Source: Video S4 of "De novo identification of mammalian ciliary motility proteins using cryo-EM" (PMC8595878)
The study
The authors study the structure of the doublet microtubules of mammalian motile cilia by cryo-EM, then use zebrafish and mouse mutants to test two related small proteins of these microtubules, Pierce1 and Pierce2.

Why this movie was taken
Motile cilia in the embryonic node, the mouse left-right organizer, rotate and move fluid. Live E8.0 mouse embryos were mounted with the node facing up and filmed by differential interference contrast (DIC), without any fluorescent marker, with a 100x/1.25 oil lens at about 100 frames per second. Embryos were imaged blind to genotype. Six labelled panels, each an example from one genotype: top row, A wild type, B Pierce1+/- (heterozygous), C Pierce1-/- (null); bottom row, D wild type, E Pierce2+/- (heterozygous), F Pierce2-/- (null). The caption text is printed at the right. No clock or scale bar is visible, and the playback speed relative to real time is not stated, so rates should be compared between panels with caution.

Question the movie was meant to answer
How do nodal cilia move in each genotype, and does their rate or pattern of movement differ from wild type?

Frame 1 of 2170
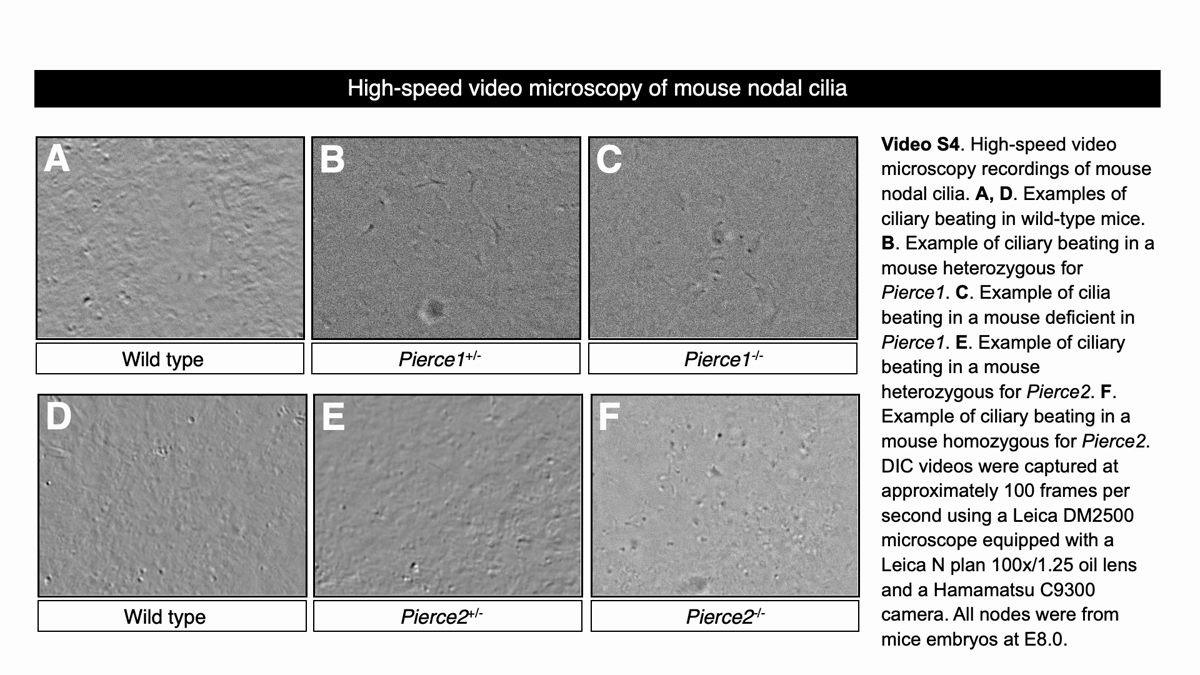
The ventral surface of the mouse node is a shallow pit whose cells mostly carry a single motile cilium each. In earlier work, nodal cilia, usually 9+0 axonemes without a central pair, are powered by dyneins that slide neighbouring doublet microtubules. They rotate clockwise seen from the ventral side (PMC3866868) at roughly 10 turns per second. Because they tilt toward the posterior, the sweep away from the cell surface drives fluid better than the return sweep near it, producing leftward flow. Cells at the node's edge sense this flow and set left-right asymmetry.

In the same study's structure, Pierce1 and Pierce2 link the proteins inside the doublets to the docking complex of the outer dynein arms. Removing either one tests whether rotation depends on it, or whether its relative can compensate.

At this instant slender curved filaments, likely cilia lying partly in the focal plane, stand out in Pierce1+/- and also in Pierce1-/-, so losing Pierce1 has not abolished cilia. The Pierce2-/- node bears many small dots and short rods, some plausibly cilia seen end-on or obliquely, others perhaps granules. The clips have had their steady background subtracted, so a motionless cilium could be hidden, and visible number or surface texture is not a phenotype. One still cannot show whether any cilium rotates.

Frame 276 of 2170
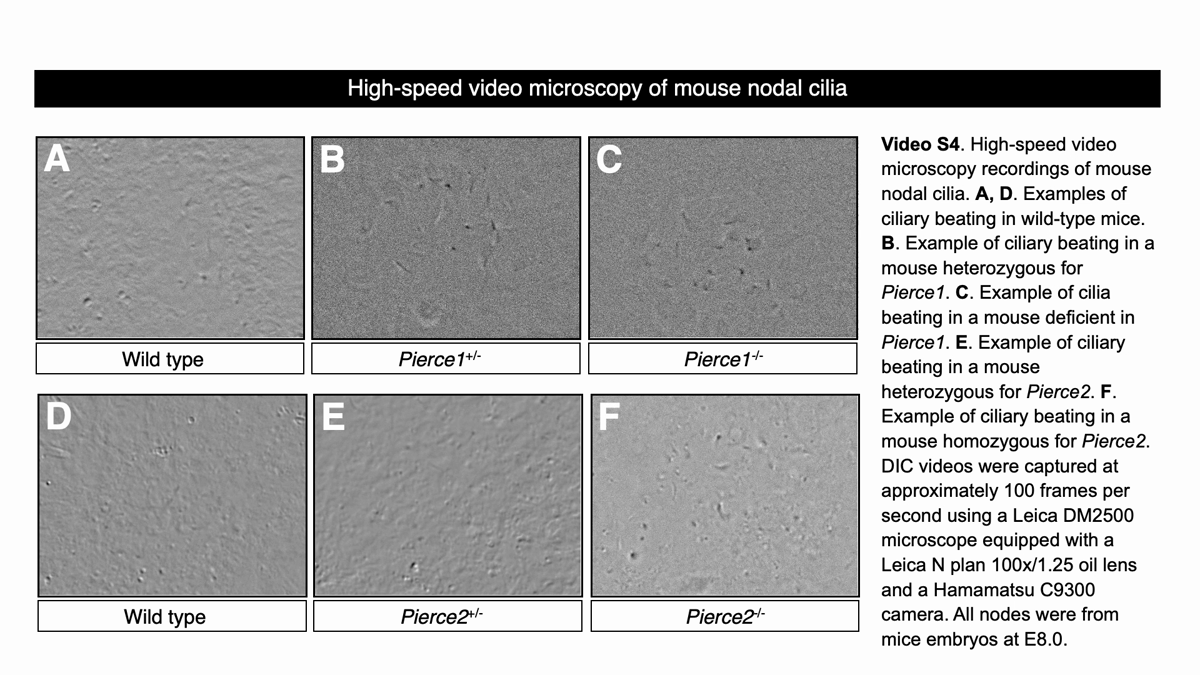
Cilia in all six nodes are turning, so dynein-driven sliding is still converted into movement without either Pierce protein alone. Compact dots and curved rods replace one another rhythmically at fixed sites while a round body in Pierce1+/- holds its place, as anchored cilia sweeping a cone would, end-on when upright and side-on when leaning. The position of each filament advances clockwise around its base as displayed, which favours rotation over back-and-forth beating.

If each image step is one camera exposure at about 100 per second, Pierce1-/- cilia make about 3.5 turns per second, against about 5 in Pierce1+/- and 9 in the wild type of the same row. In the lower row, wild-type and Pierce2-/- cilia both turn at about 13 to 14 per second.

One explanation is that the remaining Pierce protein partly supports dynein docking, less fully when Pierce1 is missing. Differences in temperature or health between single embryos could also slow cilia. A regular rhythm at each site argues against passive wobble in flow.

Wild-type and Pierce2+/- cilia are partly masked by surface relief but beat too; individual Pierce2+/- cilia turn at about 12 to 14 per second.

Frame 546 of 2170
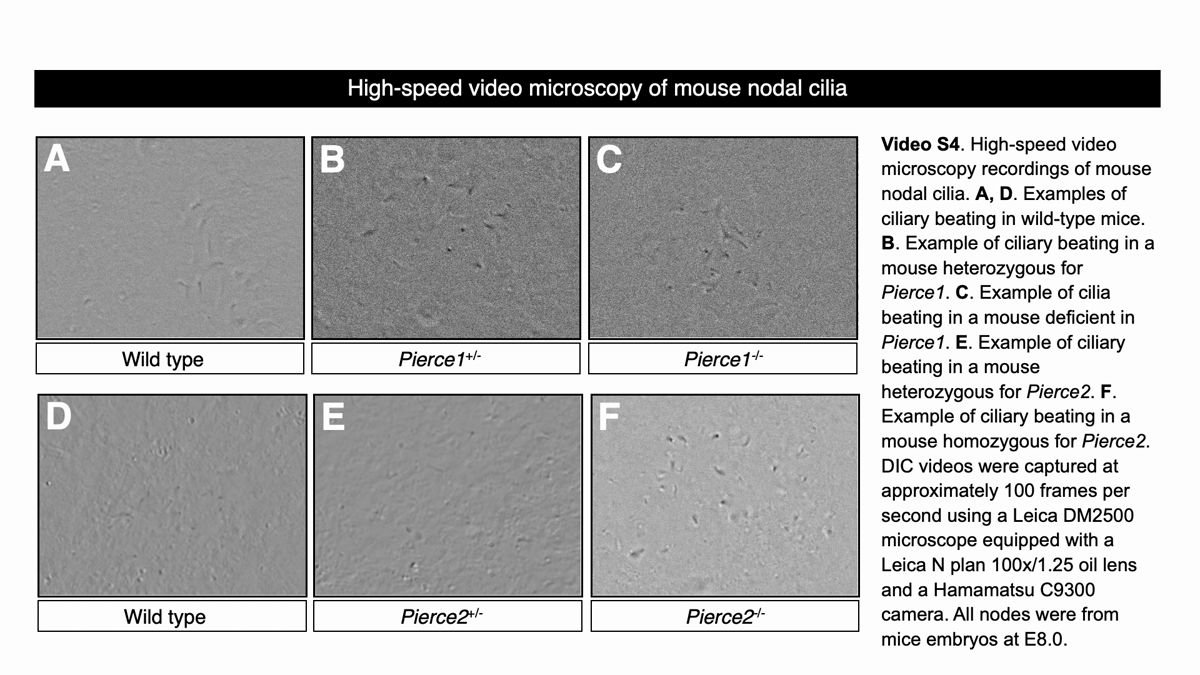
Wild-type cilia now emerge as slender, curved filaments standing clear of the cell surface in the first wild-type node. They were already rotating; the relief that hid them has faded because the node drifts slowly past the averaged background removed from the clip, so their appearance is neither new growth nor a sudden start of beating. This gives the mutants a wild-type shape for comparison: Pierce1-/- filaments are similarly slender and curved, with no obvious loss of cilia.

The rate differs more than the shape. At the stated camera speed, these wild-type cilia turn about 8 times per second and Pierce1+/- cilia about 4 to 5, while Pierce1-/- cilia still manage only about 3.5, each taking nearly 30 exposures to trade its dot for an angled filament and return. Force generation therefore persists without Pierce1, but the cycle is slow in this embryo, as expected if fewer or weaker outer dynein arms were working; the movie does not show the arms themselves.

Pierce2-/- cilia keep turning at about 13 per second. The second wild type and Pierce2+/- look indistinct by eye through relief and shaking, yet their cilia rotate at comparable rates, so no slowing follows from losing Pierce2.

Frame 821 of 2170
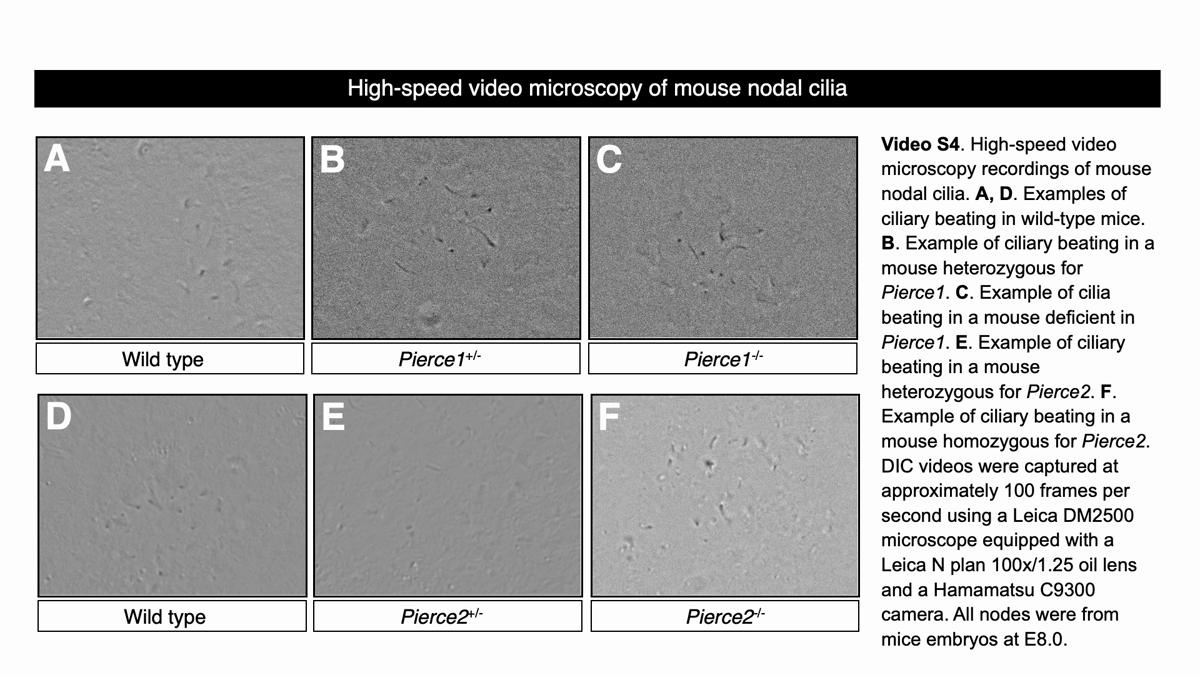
Cilia in the Pierce1+/- node are cycling through recurrent postures, as rotating, anchored cilia should. In the right of the cluster, compact dots give way to a long curved filament, return to dots, and then a similar filament reappears at nearly the same place and angle. Its neighbours repeat every 14 to 25 exposures, about 4 to 7 turns per second at the stated camera speed, and most advance clockwise as displayed, so this is active rotation rather than passive wobble.

Pierce1-/- cilia follow the same clockwise path more slowly, close to 3.5 to 4 turns per second, while the first wild type runs at about 8. Losing Pierce1 therefore seems to spare the direction and general form of the sweep and to reduce its speed.

The second wild-type node now shows a central group of slender, angled cilia as the masking relief fades, turning at about 13 to 14 per second. Pierce2-/- cilia mostly turn at 12 to 17 per second over the same kind of path, so their dyneins drive an apparently normal cycle. Pierce2+/- shows only a few faint short rods, but several of these also rotate, at about 12 to 14 per second.

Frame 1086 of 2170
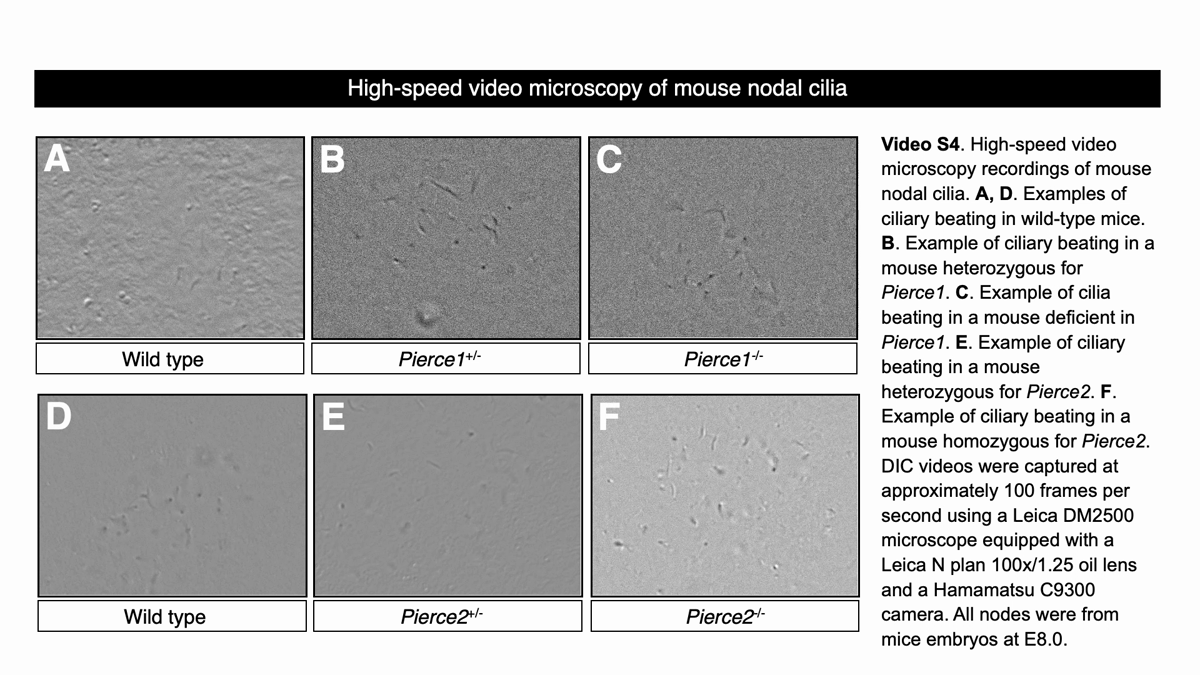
Cilia in both null nodes go on rotating site by site, as expected if each cell's single cilium is driven by its own dyneins. In Pierce2-/-, neighbouring cilia keep different rates, mostly between 12 and 17 turns per second with one conspicuous slower cilium near 9 to 10, if exposures are 10 ms apart. Passive bending in a shared flow would give neighbours one common rhythm, so these distinct rates favour active movement without Pierce2. Their dots, rods and hooks are successive phases of the cycle, but views spaced more than a turn apart cannot give the order of the phases.

Pierce1-/- cilia again swing between dots and long, arched filaments, much like Pierce1+/- in shape, arguing against severe shortening or rigid arrest. They remain the slowest, near 3.5 turns per second against about 4.5 in Pierce1+/- and 8 in the first wild type.

Surface relief has returned in the first wild-type node, leaving only a few short filaments distinct by eye. This is drift away from the subtracted background, not a loss of cilia, and their rotation continues at the same rate. Pierce2+/- cilia look faint but still turn, several at 12 to 14 per second.

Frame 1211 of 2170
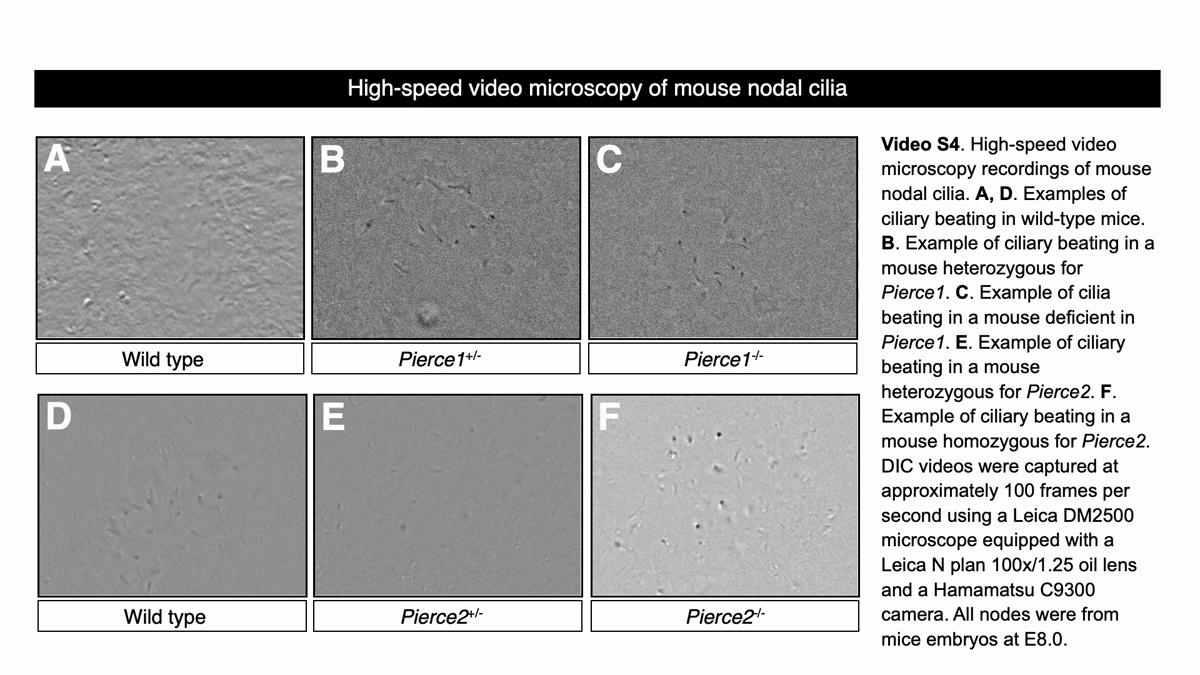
Cilia in the Pierce2-/- node keep returning to the same posture, as a steady rotation without this protein would produce. An upper cilium goes from rod to compact dark dot and back at nearly one spot: a tilted axoneme sweeping a cone looks near end-on when upright and rod-like when leaning toward the surface. Most of its neighbours advance clockwise around their bases as displayed, so their beat is rotary rather than back and forth.

The cilium just below it darkens to a dot at some of the same moments, but the two are not in step. The upper one turns about 9 to 10 times per second and the lower one about 13, if exposures are 10 ms apart, so matching views are chance meetings of two separate dynein-driven cycles.

Pierce1-/- cilia pass from long, slanting filaments to short rods and dots, foreshortening rather than shrinkage, since long views return after short ones. At 3 to 4 turns per second, each completes only about one turn in this short interval, whereas second wild-type and Pierce2-/- cilia complete several. Neither null shows gross arrest, but the Pierce1 null is slow. Pierce2+/- cilia stay faint yet rotate.

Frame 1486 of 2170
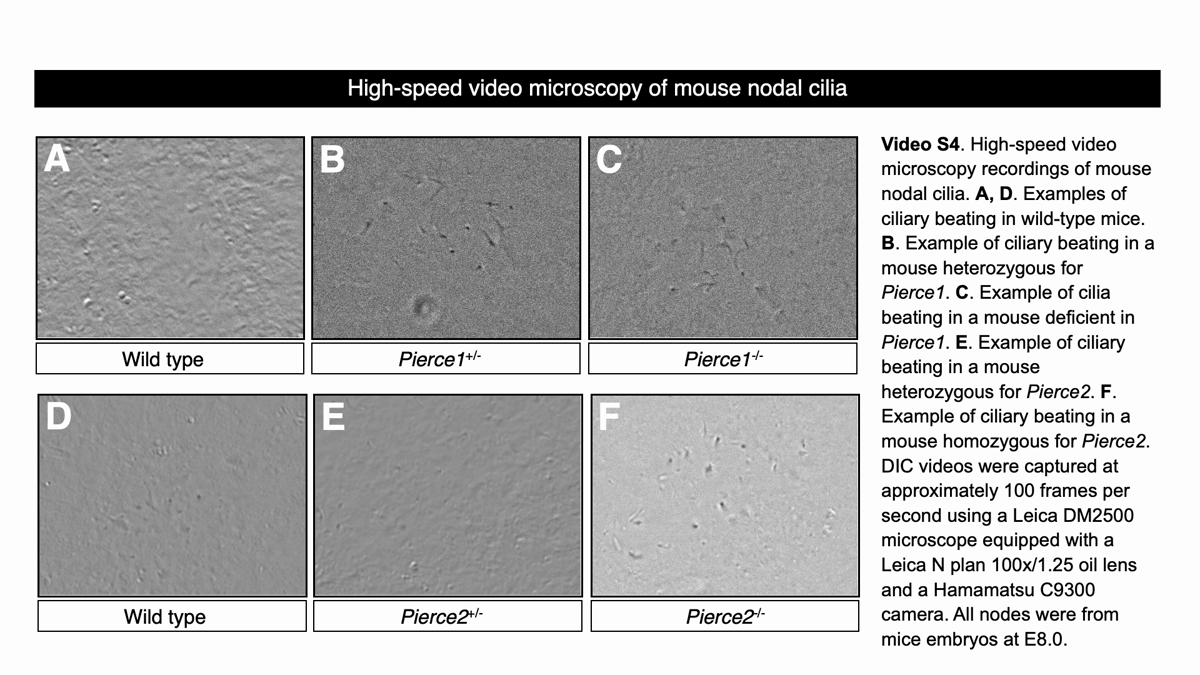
Pierce2-/- cilia keep rotating, while the halt in the whole upper row is not biological. After about one-third of this interval, wild-type, Pierce1+/- and Pierce1-/- cilia all take on one posture at the same moment, near frame 1297, and then hold it down to the background grain. Dyneins running out of ATP would not stop every cilium in three embryos together, so these clips have reached a held last image. The stillness says nothing about losing Pierce1; the earlier slow rotation remains the evidence there.

In Pierce2-/-, the upper cilium passes from rod to dark dot and back, and its lower neighbour does the same on its own faster cycle, about 13 turns per second at the stated camera speed. One pale, curved filament to their left stays at one place and angle while its contrast flickers as the node drifts and shakes. It is probably an immotile cilium or a non-ciliary structure, and alone does not show a defect.

Surface relief sharpens in Pierce2+/- and the second wild type through drift against the subtracted background. Their cilia are harder to see by eye but keep turning, about 14 times per second in the wild type and 12 to 14 in individual Pierce2+/- cilia.

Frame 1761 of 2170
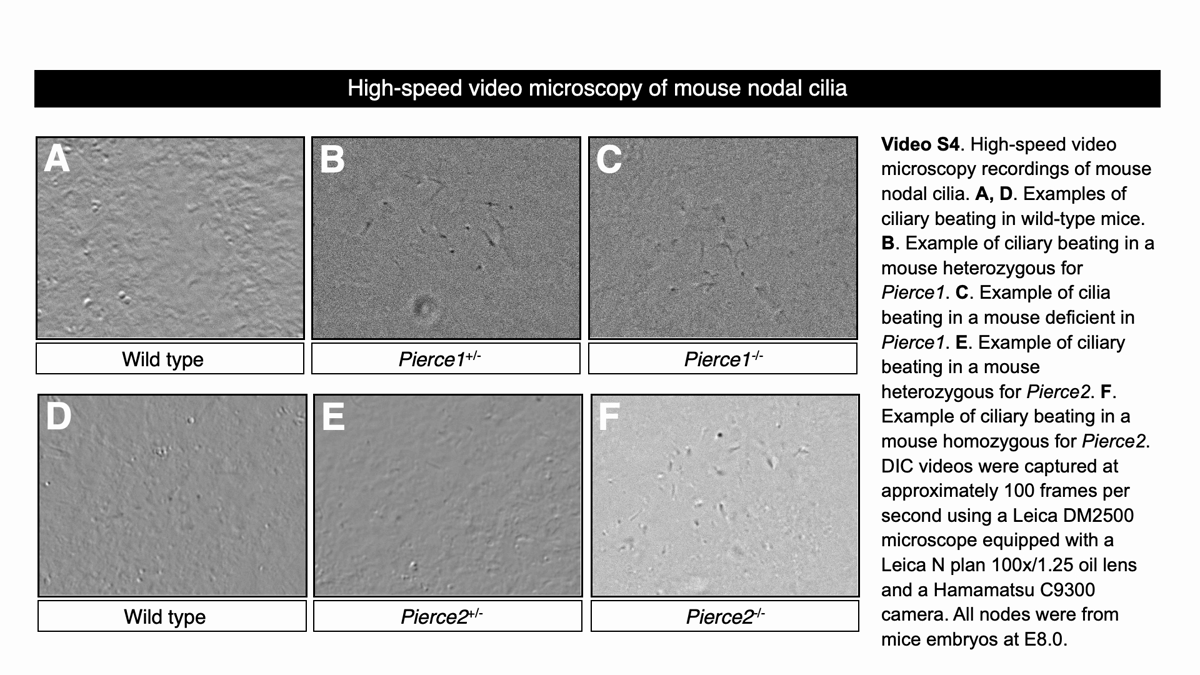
Pierce2-/- cilia are still being driven round, and their lower-row neighbours are too: second wild-type cilia turn at about 14 per second, Pierce2-/- cilia mostly at 12 to 17, and individual Pierce2+/- cilia at about 12 to 14, if exposures are 10 ms apart. Relief and a regular shake of the field hide the wild-type and heterozygous swings in widely spaced views. Similar rates and the same clockwise sense, as displayed, mean that losing Pierce2 causes no rotation defect visible here, probably because Pierce1 is sufficient in nodal cilia.

The upper Pierce2-/- cilium leans as a rod, then appears as a dark dot in several views. These views fall near the same phase of a fast cycle; it does not pause. Its lower neighbour turns from dot to sideways rod and back on a quicker cycle, so the pair is not locked in step by shared flow.

Toward the left edge of the group, a pale curved filament brightens, dims and changes contrast without moving. It does not sweep with its neighbours, so it remains a candidate for an immotile cilium or a non-ciliary structure.

All three upper-row nodes stay held, so their stillness carries no biological meaning.

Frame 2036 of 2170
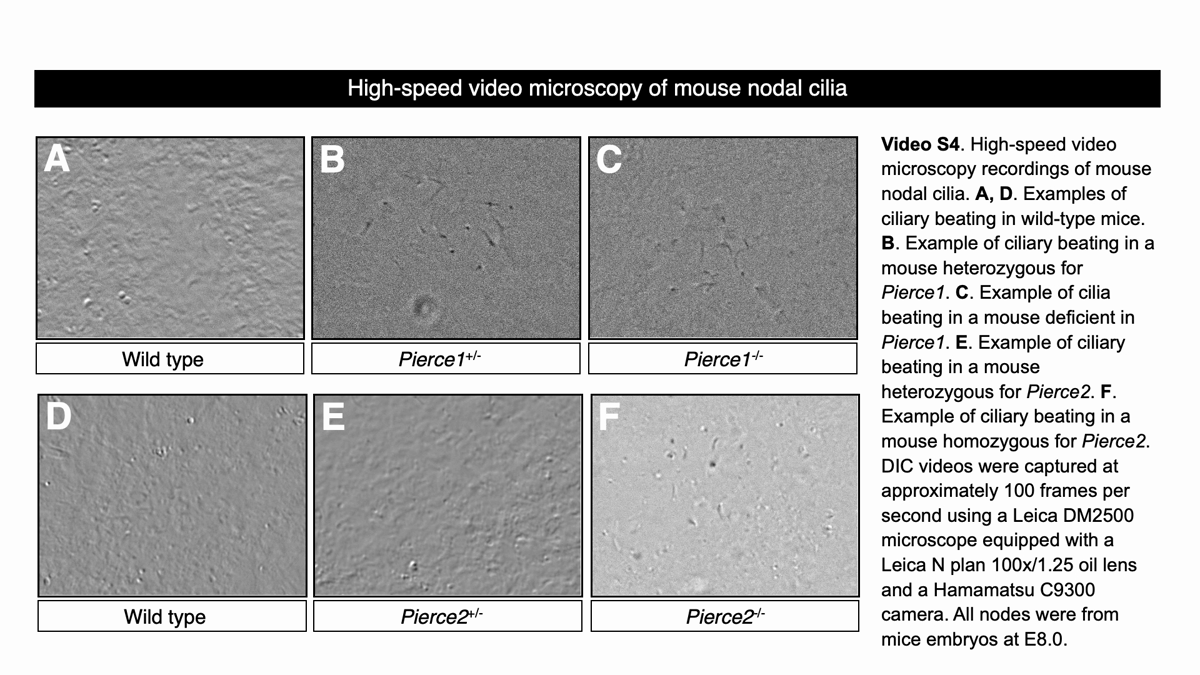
Pierce2-/- cilia still rotate about fixed sites, so dyneins keep bending their axonemes without this protein. The upper-lower pair appears to swap roles, the upper cilium going from dot to rod and curved filament while the lower one becomes a dot. This is what two independent cycles at about 10 and 13 to 14 turns per second would show, rather than shared passive bending in flow.

The second wild-type and Pierce2+/- nodes also keep beating under their sharpening relief. Wild-type cilia turn at about 14 per second and single Pierce2+/- cilia at about 11 to 14, at the stated camera speed, so the Pierce2 null matches its row. The three upper-row nodes remain held.

Neither null shows gross arrest, which fits partial compensation by the relative. The two nulls are not alike, though: before its clip was held, the Pierce1-/- node turned at 3 to 4 per second, less than half its wild-type companion. In other work Pierce1-null mice have laterality defects although their nodal cilia look morphologically normal (PMC4917697); slow rotation would weaken leftward flow and could help explain this, but no flow is shown here.

